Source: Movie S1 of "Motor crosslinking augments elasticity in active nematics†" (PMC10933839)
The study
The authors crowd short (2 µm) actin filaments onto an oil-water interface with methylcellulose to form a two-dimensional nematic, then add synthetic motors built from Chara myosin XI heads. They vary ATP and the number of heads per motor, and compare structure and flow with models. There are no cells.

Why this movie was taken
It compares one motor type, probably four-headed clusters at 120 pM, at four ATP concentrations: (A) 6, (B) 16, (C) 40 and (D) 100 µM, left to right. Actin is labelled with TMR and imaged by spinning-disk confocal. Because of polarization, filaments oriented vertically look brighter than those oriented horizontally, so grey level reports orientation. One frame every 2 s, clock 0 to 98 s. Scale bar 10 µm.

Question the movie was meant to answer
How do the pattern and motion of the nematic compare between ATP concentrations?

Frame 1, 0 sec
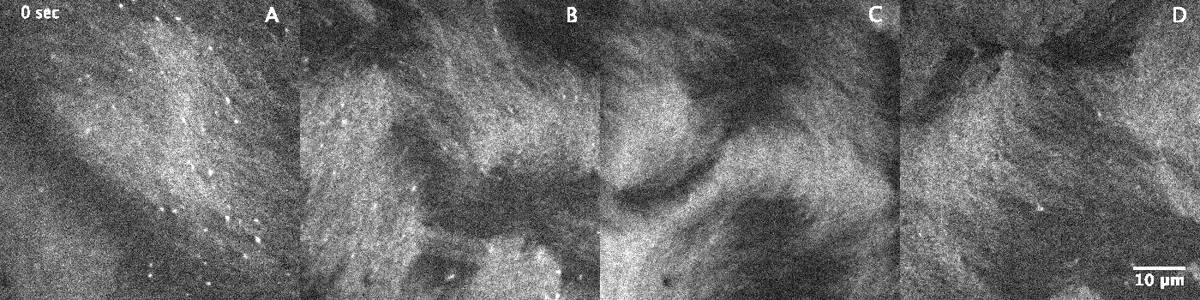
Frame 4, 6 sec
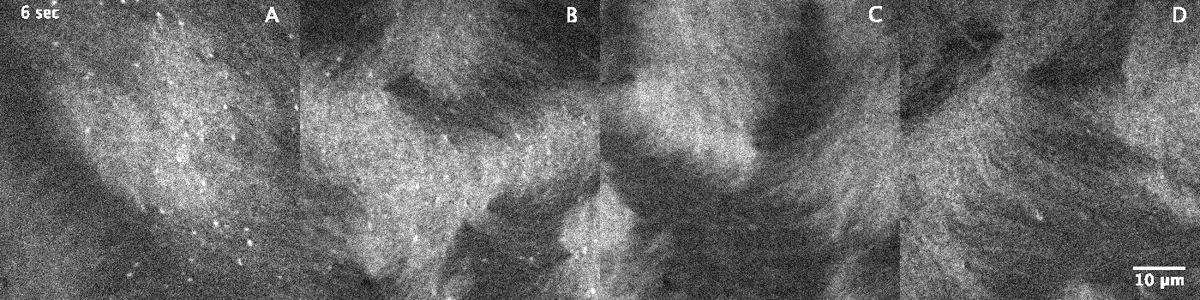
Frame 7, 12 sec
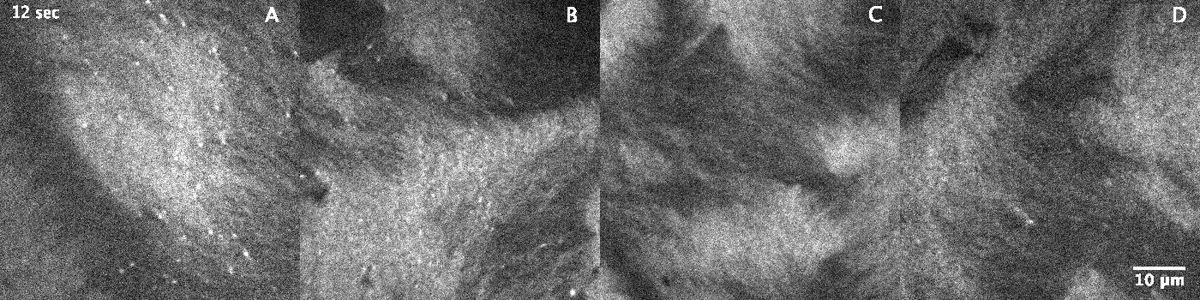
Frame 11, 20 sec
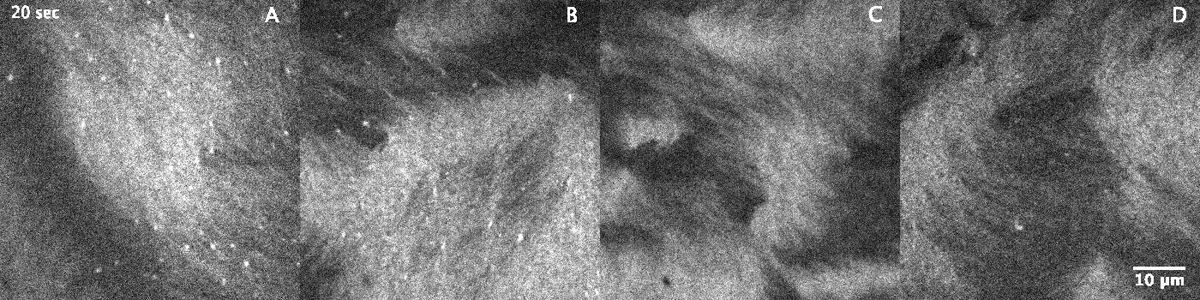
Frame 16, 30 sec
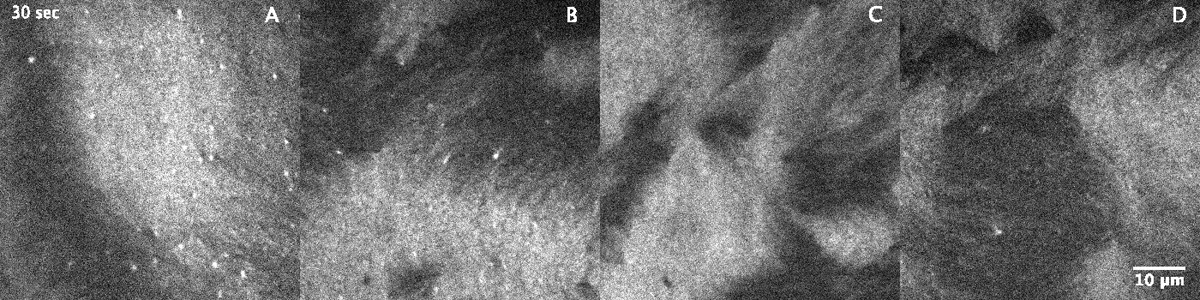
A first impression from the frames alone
Pattern turnover peaks at intermediate ATP and falls again at 100 µM. Frames: the 40 µM layer replaces its pattern in about 2-6 s and the 16 µM layer over several seconds, while the 100 µM and especially the 6 µM layers keep theirs much longer. Established: more ATP speeds stepping but shortens the bound time of myosin heads. Inference: a cluster must keep two filaments bridged, so effective drive may be optimal where stepping and bridging balance, at an ATP level set by head number. One field per condition leaves sample differences (density, motor loss, age) possible.

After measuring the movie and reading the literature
Flow is fastest at intermediate ATP
In these actin layers driven by four-headed myosin clusters, the pattern changes fastest at 40 µM ATP (the motors' fuel) and is slow again at 100 µM, which is the main published result of the paper the movie belongs to.

The cause cannot be tested from this movie: each ATP level is one layer, and no bound motors, stress or elasticity were measured. The observation itself is firm. The 40 µM layer moves faster than the 6 and 100 µM layers in 49 of 49 frame pairs, and than the 16 µM layer in 48 of 49, with whole-field drift removed. Its pattern loses half its correlation in one 2 s frame, against about 6, 20 and 60 s at 16, 100 and 6 µM. A noise floor and known warps show that fast motion is underestimated.

The companion movies agree only in part. Eight-headed clusters peak in flow at 500 µM and slow by 1000 µM, though frame correlation does not separate 50 from 500 µM. Three-headed clusters slow at 100 µM, but flow shows no rise from 6 to 16 µM. So a rise and fall is seen by flow in 1 of 2 other movies, the fall in 2 of 2.

The reader's explanation, a balance between stepping and bridging two filaments, is in outline the paper's own. Run length falls and speed rises with ATP on single filaments. The authors let bridging set nematic elasticity, so flow slows while drive still rises. The reader said drive falls. At 100 µM the vorticity length does not grow, and filamin, which adds no motor, raises speed; both favour elasticity. Yet a version with bridging inside the drive is in the supplement, and the main model predicts a fall of a few per cent where this series falls about sevenfold. The model peak also moves above 100 µM when one fitted exponent is raised. The balance is therefore supported, the exact route is not settled.

Replication is mixed. Of 8 published speed series, 3 show a clear rise and fall, 2 a weak one, and 3 do not, one of which stops at 100 µM, below where a peak would be expected. Tetramer peak speed varies from about 0.4 to 2.5 µm/s. Peak positions do keep their order between three and four heads in the plotted replicates; the eight-head peak is one series.

None of this is new. The abstract states the nonmonotonic flow, Fig. 2B plots this very series, Fig. S4 is titled with it, and Fig. 3 contains the head-number test. The reader's other test, ATP exchange in one layer, was not found. The nearest other paper opened, on kinesin gels, shares the dual role of motors but reports a different outcome. The score is low because this is the paper's headline result.

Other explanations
1. Active drive itself falls at high ATP (the first reader's wording). For: the measured fall is far steeper than the elasticity model; the supplement's alternative model also puts bridging into drive, as motor speed times crosslinking. Against: with its parameters (C1 80, C2 400 µM) that product peaks near 180 µM by my calculation, so drive still rises from 40 to 100 µM; the kinetic simulation also has strain rate rising there; length does not grow; filamin without added motor restores speed, though it could also help stress transmission. About 20% as main cause at 100 µM.
2. Chamber differences (motor loss, density, aggregates, age). For: one field per condition; tetramer peak speed 2.5, 0.7 and 0.4 µm/s in three series; trimer high-ATP panels carry bright aggregates. Against: each series same day and stocks; independent 120 pM tetramer preparation also falls, from about 0.7 at 75 to 0.25 at 100 µM. About 5% as whole cause; likely to affect peak height.
3. Noise, drift, display or splicing artefact: excluded by checks. Under 2%.
4. Fuel exhaustion: would slow low-ATP layers first and progressively; no progressive slowing seen in D. Under 2%.

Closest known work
PMC10933839 (source, opened): same observation, same data, and the head-number shift; differs only in assigning the fall mainly to elasticity. Nothing is left as new.
PMC9617906 (opened at passages): nearest other paper. Kinesin-microtubule crosslinked gels where motors fluidise or stiffen depending on ATP. Same dual role of motors; differs in material and in reporting a switch of instability direction, not a flow-speed peak.
PMC10491317 (preprint of the source, seen in a check, not opened). Lemma et al. 2019, ref. 21 (known only through the source text, not opened).

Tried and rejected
Rejected as causes: repeated frames, saturation, drift, noise, progressive slowing, flow-method bias. Against my reading: no rise from 6 to 16 µM by flow in the trimer movie; frame correlation in the octamer movie does not separate 50 from 500 µM (low contrast is a possible reason, not tested); image texture length (73, 54, 48, 55 px) does not reproduce the published shorter length at 100 µM. My earlier statement that the fall recurs across preparations was too wide and is replaced by the 8-series count. Searches in checks gave nothing closer.

